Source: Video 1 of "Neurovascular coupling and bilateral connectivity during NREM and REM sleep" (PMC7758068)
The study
The authors record behavior, neural activity and cerebral blood volume in un-anesthetized, head-fixed C57BL6/J mice, and compare wakefulness, NREM and REM sleep.

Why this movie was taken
It is the awake example; companion videos cover NREM and REM. Left, top to bottom, on a 0-200 s axis: whisker angle (black) and heart rate (orange); change in total hemoglobin, Δ[HbT], in µM (red; zero is awake rest); cortical and hippocampal local field potential (LFP) spectrograms up to 100 Hz (yellow, power above baseline; blue, below; scale ±100%). The dark teal bar marks time that an automated classifier scored as awake (rfc-Awake). Right: whisker camera; intrinsic optical signal (IOS) camera, viewing somatosensory cortex through a thinned-skull window under 530 nm light, as reflectance change (ΔR/R, ±15%; more hemoglobin absorbs more light, so darker); eye camera. IOS images were acquired at 30 frames/s, 15 µm per pixel. The mouse's sex and the hemisphere shown are not stated; no scale bar.

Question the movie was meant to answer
In the awake state, how do whisker movement, heart rate, the eye, neural activity and blood volume behave, and how do they relate in time?

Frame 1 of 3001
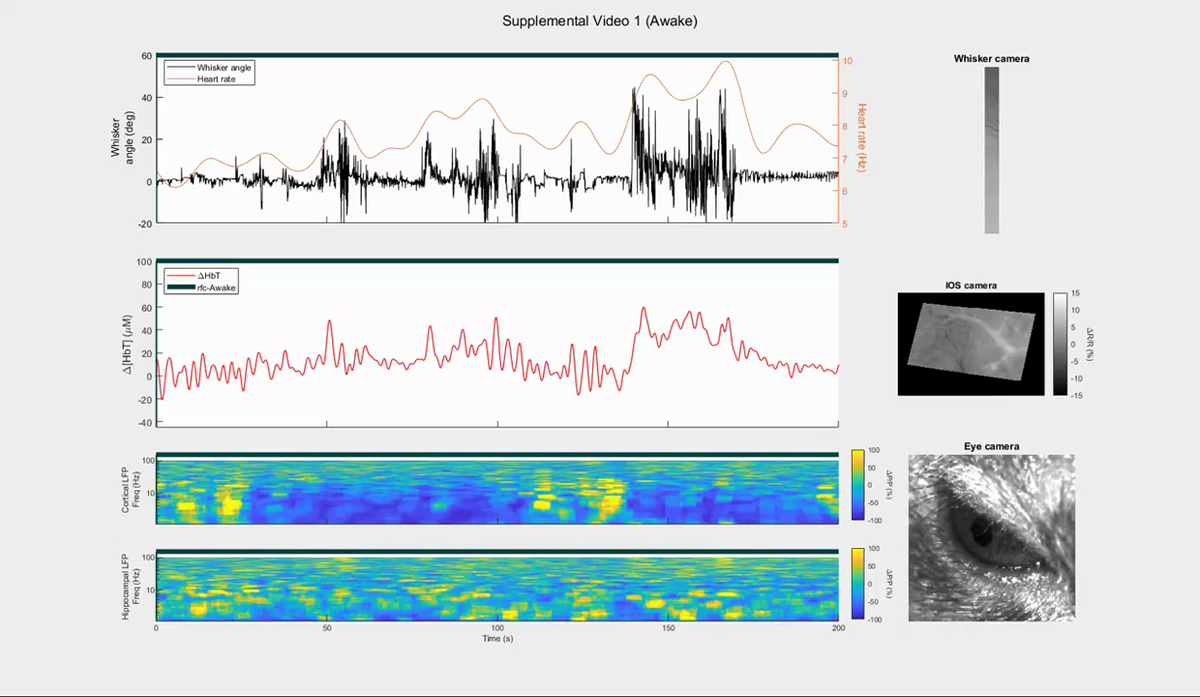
This awake mouse couples arousal to cortical blood supply. Whisking sends touch and movement signals through brainstem and thalamus to somatosensory cortex, where active neurons, interneurons and astrocytes can relax arteriolar smooth muscle. From other work, noradrenergic and cholinergic arousal systems also desynchronize cortex, widen the pupil and, with autonomic output, raise heart rate. Noradrenaline can constrict cortical vessels too, so blood volume reflects competing drives. The experiment asks how these signals align in time without sleep.

The traces already show the whole record, scored awake throughout. Whisking bouts near 50, 80-105 and 140-170 s accompany faster heart rate and higher Δ[HbT]; the last, strongest bout reaches nearly 10 Hz and about 60 µM. Low-frequency cortical power is mostly suppressed during these bouts, whereas hippocampal power is patchier.

At the start, the mouse is in quiet wakefulness: its whiskers are nearly still, its heart beats at about 6-6.5 Hz, and its eye is open with a modest pupil. Blood volume oscillates around rest, probably through spontaneous arteriolar tone changes. Across the window, parenchyma is near baseline reflectance; bright branches suggest less hemoglobin in some surface vessels, although slight image misalignment could contribute.

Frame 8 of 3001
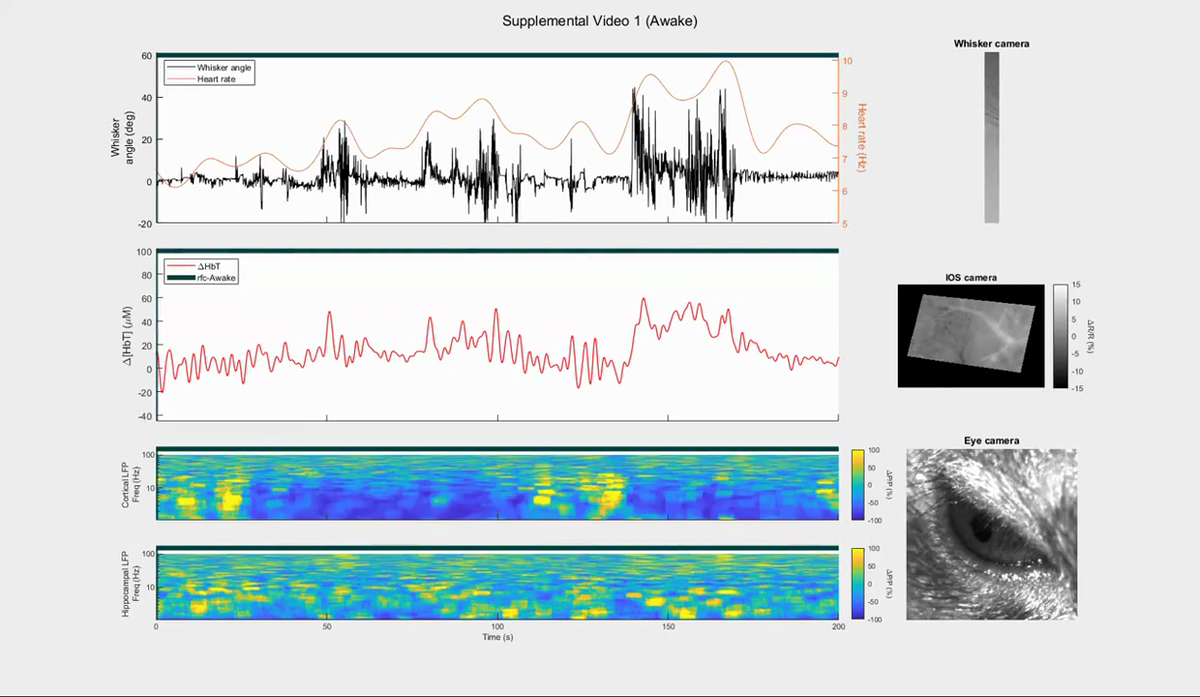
The mouse stays in quiet wakefulness, and nothing biological visibly changes. The panels are only redrawn at a slightly different size. If the 3001 frames span the 200 s record evenly, this interval is only about half a second. The whiskers hold their position, the lids stay open and the pupil keeps about the same size, so there is no sign of an arousal shift.

The cortical vessels also keep their pattern. Besides the broad bright branches noted earlier, fine dark branches persist elsewhere in the window, marking more hemoglobin than baseline. Surface vessels therefore do not all deviate in the same direction, perhaps because arterioles and veins fill differently, although misalignment remains possible.

The Δ[HbT] trace dips to about −20 µM within the first few seconds while the whiskers are nearly still. Such swings at rest probably reflect arteriolar tone, which changes over seconds, too slowly to show clearly in this interval.

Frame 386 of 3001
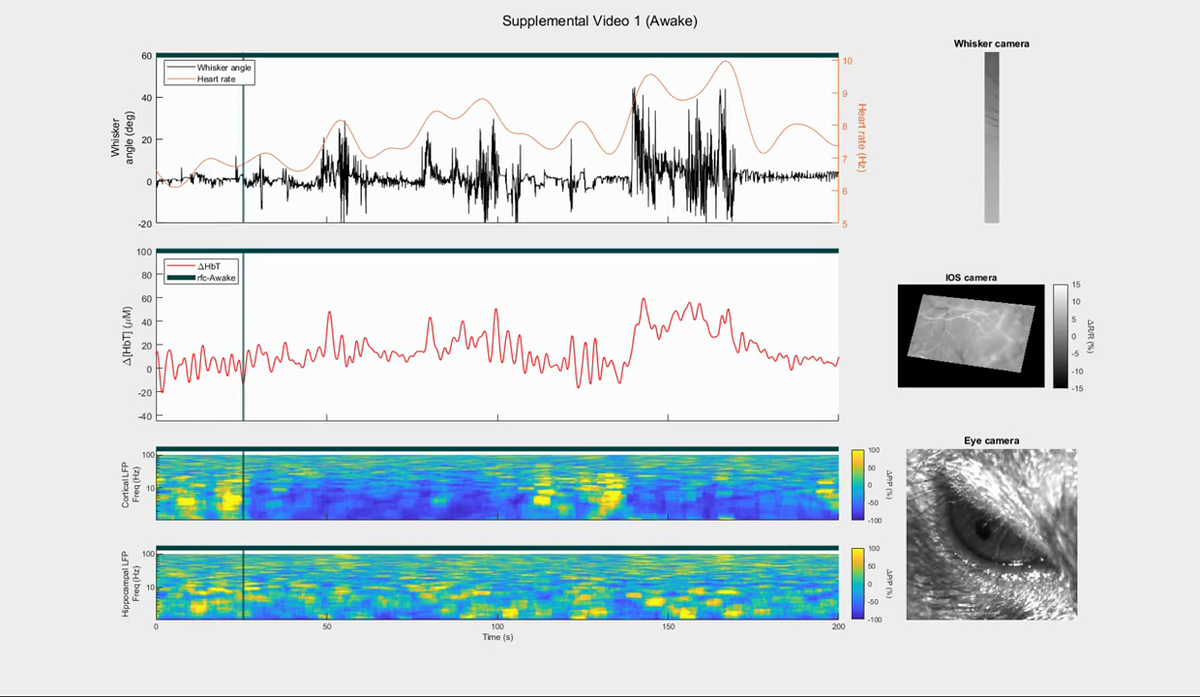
The mouse remains in quiet wakefulness while its pial vessels cycle between fuller and emptier states. Time now stands near 25.7 s, and Δ[HbT] has swung repeatedly every few seconds, reaching a trough of about −12 µM. At this trough, parenchyma is lighter and a fine branching tree, dark at the start, is sharply bright: these vessels hold less hemoglobin. They were also bright near 10 s and darker again by 13.6 s, so they are probably arterioles constricting and redilating. This reversal makes static misalignment a weaker explanation. The broad branches, probably veins, lighten and darken in step with the tree, but their extra lightness over the tissue shrinks across these 25 s, so they probably regain hemoglobin slowly.

These swings continue with only small whisker twitches, so sustained whisking is not needed to drive them. Heart rate rises from about 6 to 7 Hz by 16 s. Cortical low-frequency power strengthens around 6-11 s and again around 18-25 s, suggesting more synchronized neurons, and the pupil shrinks to roughly half its starting area. Both fit low arousal, although the classifier still scores wakefulness and the open eye shows no lid closure.

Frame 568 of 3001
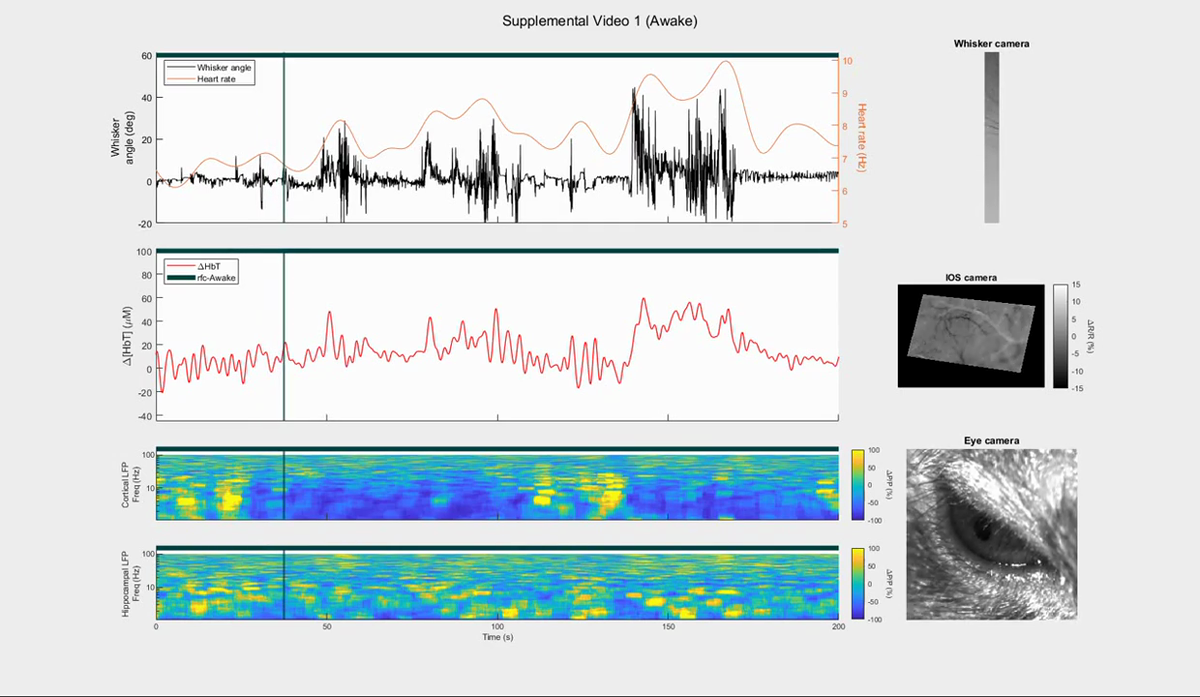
The mouse becomes slightly more aroused while staying quiet, and its cortex shifts from synchronized to desynchronized activity. Low-frequency cortical power falls below baseline from about 25 s and is strongly suppressed by 28 s. During this change, at about 26 s, the lids close and reopen within a second: a blink. Blink and desynchronization may share an arousal signal, although one blink cannot show that. Small whisker movements near 28-31 s lead into a heart-rate peak of about 7.2 Hz and a clearly wider pupil at 32 s, which then shrinks again. This cluster fits a short noradrenergic and cholinergic pulse, although neither transmitter is measured here.

The probable arterioles dilate and refill: the branching tree turns from bright to dark by about 30-32 s, as Δ[HbT] rises to about 20 µM, lightens by 34 s, then darkens again by 37.6 s near 20 µM. The first filling accompanies the twitches; the second comes as heart rate falls and whiskers are mostly still, so spontaneous tone changes probably contribute.

The broad probable veins lose their brightness when the tree darkens and regain it when the tree lightens, so they fill roughly in step with the arterioles.

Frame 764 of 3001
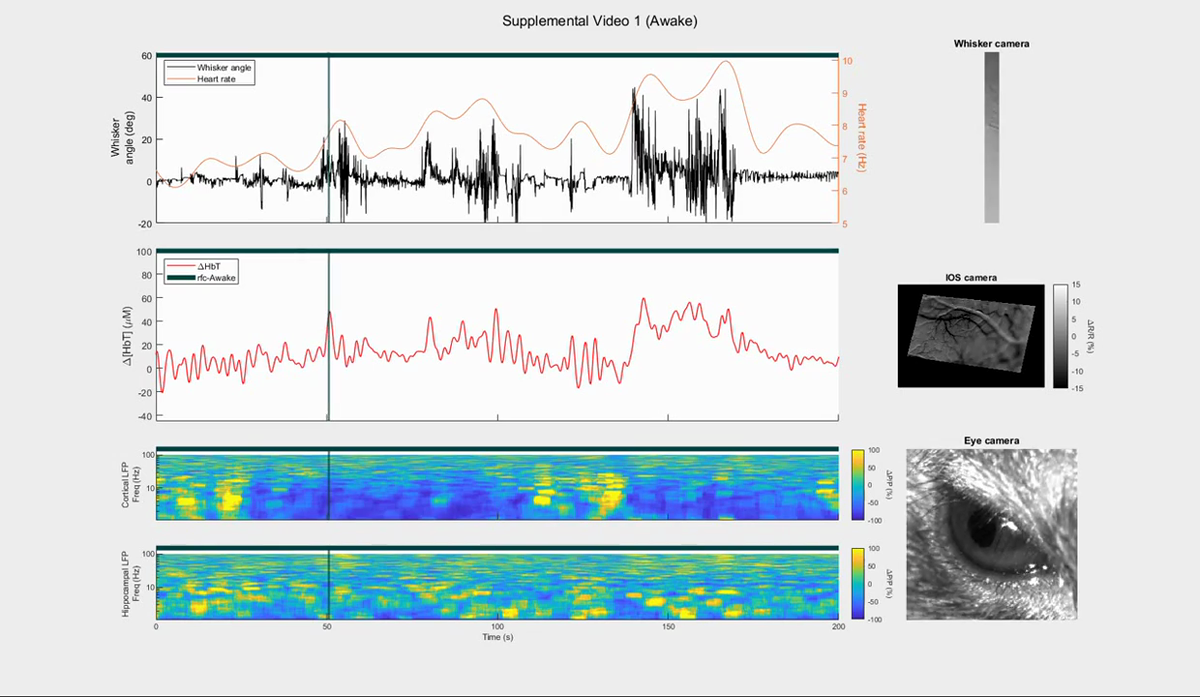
The mouse moves from quiet rest into active arousal, and its cortex receives a rapid surge of blood. The probable arterioles first constrict, turning from dark to light by about 42-46 s while the whiskers are mostly still. They begin to darken near 47.5 s, just before whisking starts at about 48 s, and are strongly dark at 51 s, when the parenchyma also darkens and Δ[HbT] nears 48 µM. Dilating arterioles and filling of smaller vessels would explain this.

Heart rate climbs from about 6.5 to 7.5-8 Hz, the lids open wider and the pupil enlarges, consistent with autonomic and neuromodulatory arousal. Cortical low-frequency power was already suppressed, so desynchronization alone does not time the surge. Blood volume peaks before heart rate and the heaviest whisking, so dilation probably follows the bout's onset or preceding arousal.

From about 48.5 s one flank of the broad probable vein looks light and the other dark, and fine texture far from it shows the same offset, so the brain has probably shifted sideways as the mouse moves. Averaged across its width, the vein darkens about as much as the tissue, so its light edge does not show slow filling.

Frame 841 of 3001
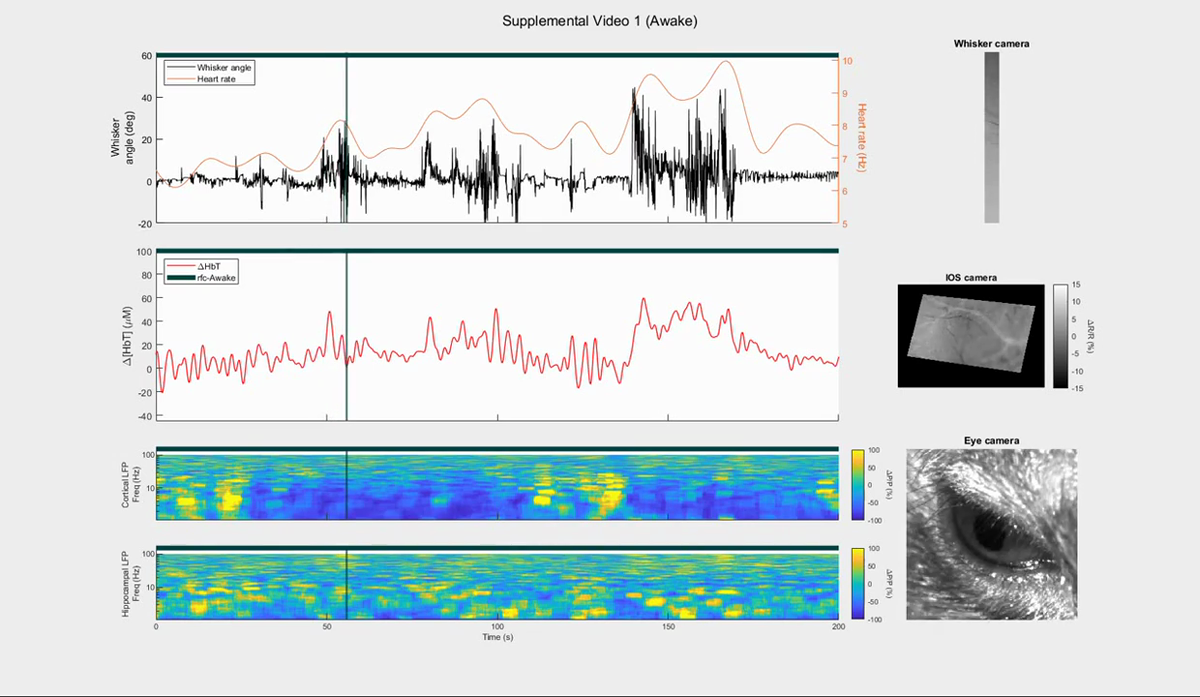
The cortex gives back most of its blood surge while the mouse is at its most active, so the arterioles do not simply track whisking moment by moment. The probable arterioles stay dark until about 52 s, fade quickly by 53 s, partly refill near 54-55 s, then fade again by 56 s. Δ[HbT] follows, falling from about 48 to 9 µM, rebounding to the high 20s and dropping to nearly 5 µM. Meanwhile whisking reaches its largest swings of this bout and heart rate peaks near 8 Hz, seconds after the blood-volume peak. Rebounding arteriolar tone or noradrenergic constriction could explain the fall. The pupil stays wide and low-frequency cortical power stays suppressed, so lost arousal is unlikely.

The broad probable vein brightens abruptly at 53.6 s, most along its trunk and with a diffuse light patch around it, then darkens with the tissue again by 55 s. The brain's sideways displacement reverses at the same moment, so movement probably explains part of this; a brief squeeze on venous blood is also possible.

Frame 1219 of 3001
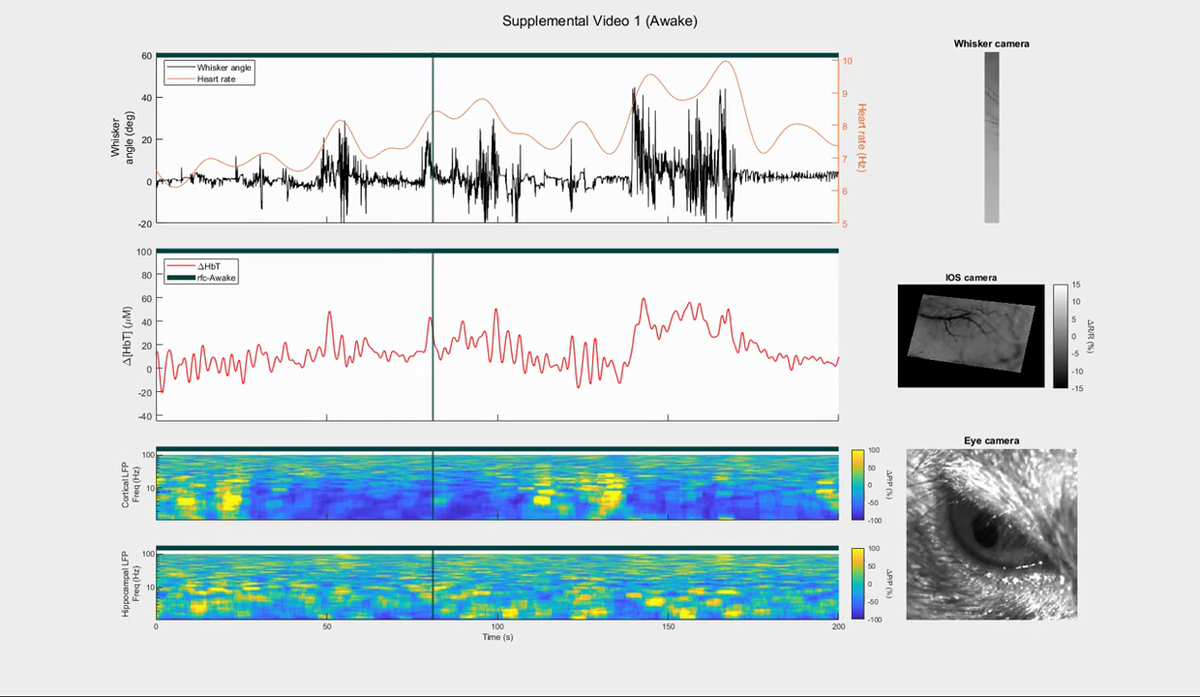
The mouse settles after its whisking bout, then re-arouses, and its cortex receives a second rapid surge of blood. From about 57 to 77 s the whiskers are mostly still, heart rate falls from about 8 to 7 Hz before edging up, and the pupil narrows. Δ[HbT] swings shrink from peaks in the low-to-mid 20s to about 6-14 µM and the probable arterioles show only faint reversals in contrast. Low-frequency cortical power stays largely suppressed, so calm behavior has not brought back synchronized activity.

Whisking resumes near 78-79 s and Δ[HbT] climbs to about 43 µM by 80-81 s. The arteriolar tree is now strongly dark and the parenchyma darkens, repeating the earlier dilation near bout onset. Heart rate is already rising and reaches about 8.4 Hz, while the pupil widens only partly. Local sensory-motor drive and wider arousal could both contribute.

The trunk of the broad probable vein lightens for less than a second near 79 s, before the arterioles fill strongly, then darkens with the tissue. The brain shifts little here, so the vein probably loses and regains blood. In other mice, large draining veins also lose hemoglobin quickly when locomotion starts (PMC11931294).

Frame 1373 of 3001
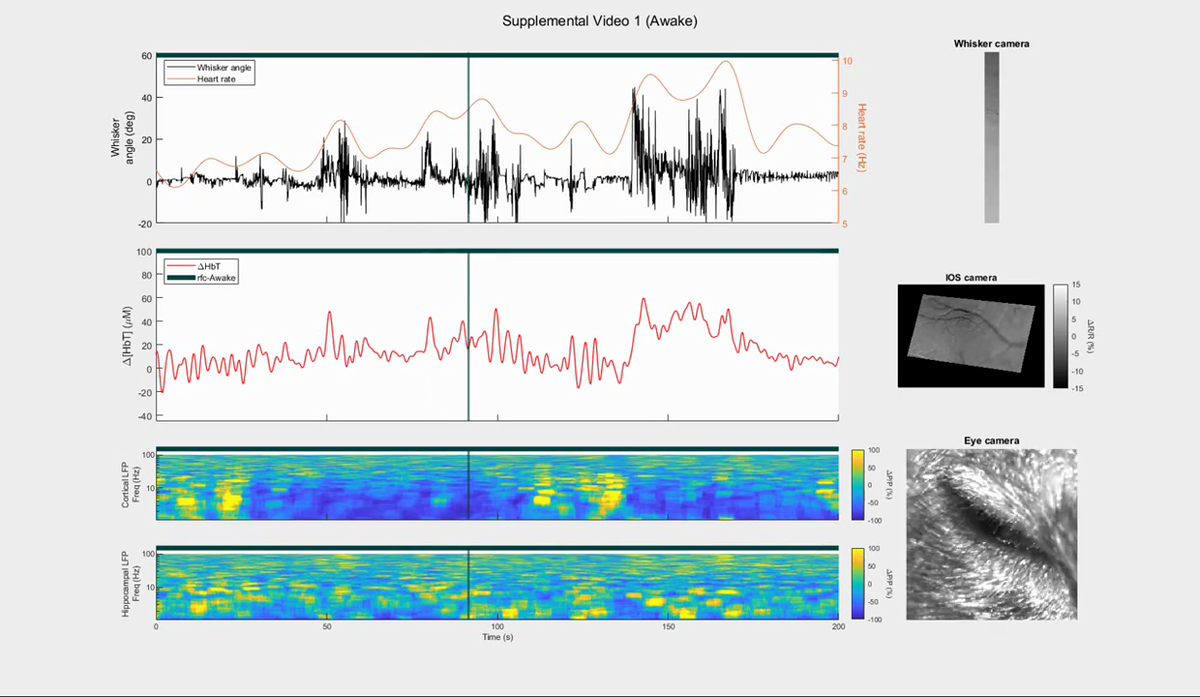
The mouse stays aroused while its cortex gives back one blood surge and builds another, and it then closes its eye. The probable arterioles empty by about 83 s, some turning faintly light, then darken strongly by 88-90 s before fading again by 91.5 s. Δ[HbT] falls from about 43 to below 10 µM, recovers to near 40 µM, then drops to just under 20. Whisker movements are modest and the heavier whisking comes later, so this second dilation again precedes the most vigorous movement.

Heart rate stays above 8 Hz and low-frequency cortical power stays suppressed, so the lid closure is probably a blink or protective squint rather than drowsiness. The lids were open at 90 s, but how long they stay shut is unknown.

A broad probable vein is slightly darker than the surrounding tissue both at the 90 s peak and as the arterioles fade, which weakly fits slower venous emptying. Its edges had turned one light and one dark at 88-89 s, so brain displacement also shapes this contrast.

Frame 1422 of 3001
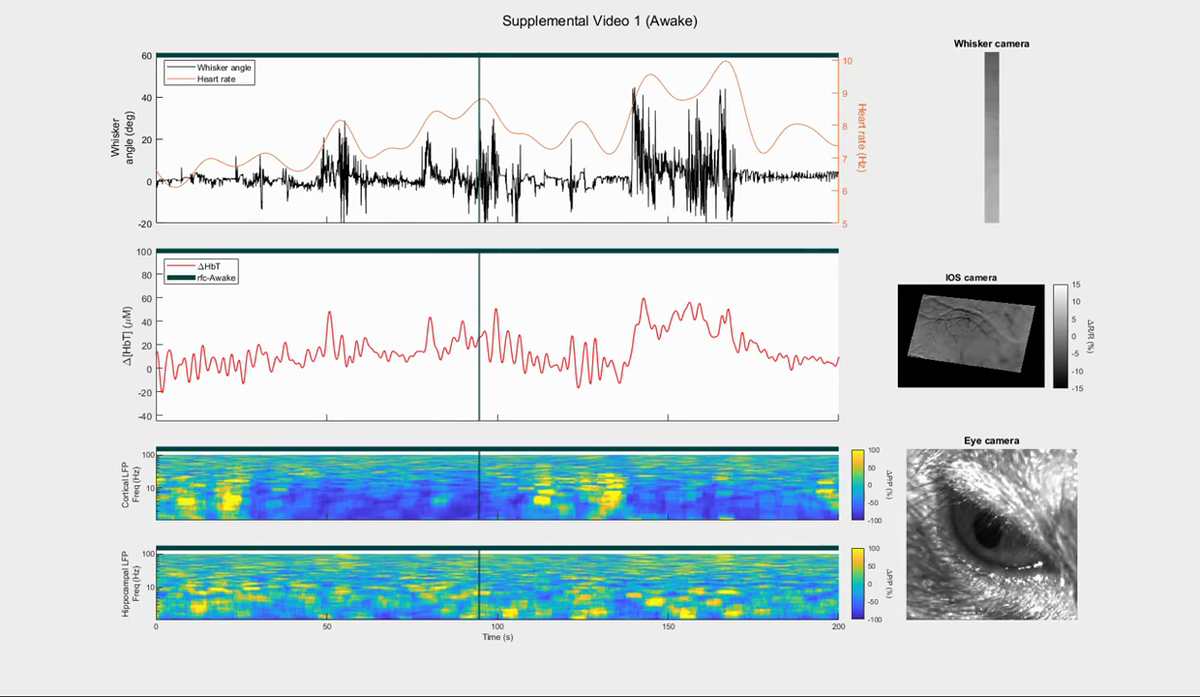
The mouse reopens its eye and stays strongly aroused while its cortical arterioles pulse through about one cycle of filling and emptying. The lids are apart again within about half a second, and the pupil remains visible afterwards, so the closure was a blink rather than drowsiness. Heart rate rises to nearly 9 Hz and cortical low-frequency power stays suppressed.

The probable arterioles darken by about 92.5 s, fade around 93-94 s and are dark again by 95 s, while Δ[HbT] moves between the high teens and mid-20s. The whiskers make only modest movements, before the heavier whisking ahead. Heart rate keeps climbing through this reversal, so sustained arousal does not hold the vessels steadily dilated; rhythmic smooth-muscle tone is a probable cause.

The broad probable vein darkens and lightens in step with the arterioles and stays slightly darker than the tissue until about 94 s. It therefore probably holds a little extra hemoglobin between pulses, rather than filling when the arterioles empty.

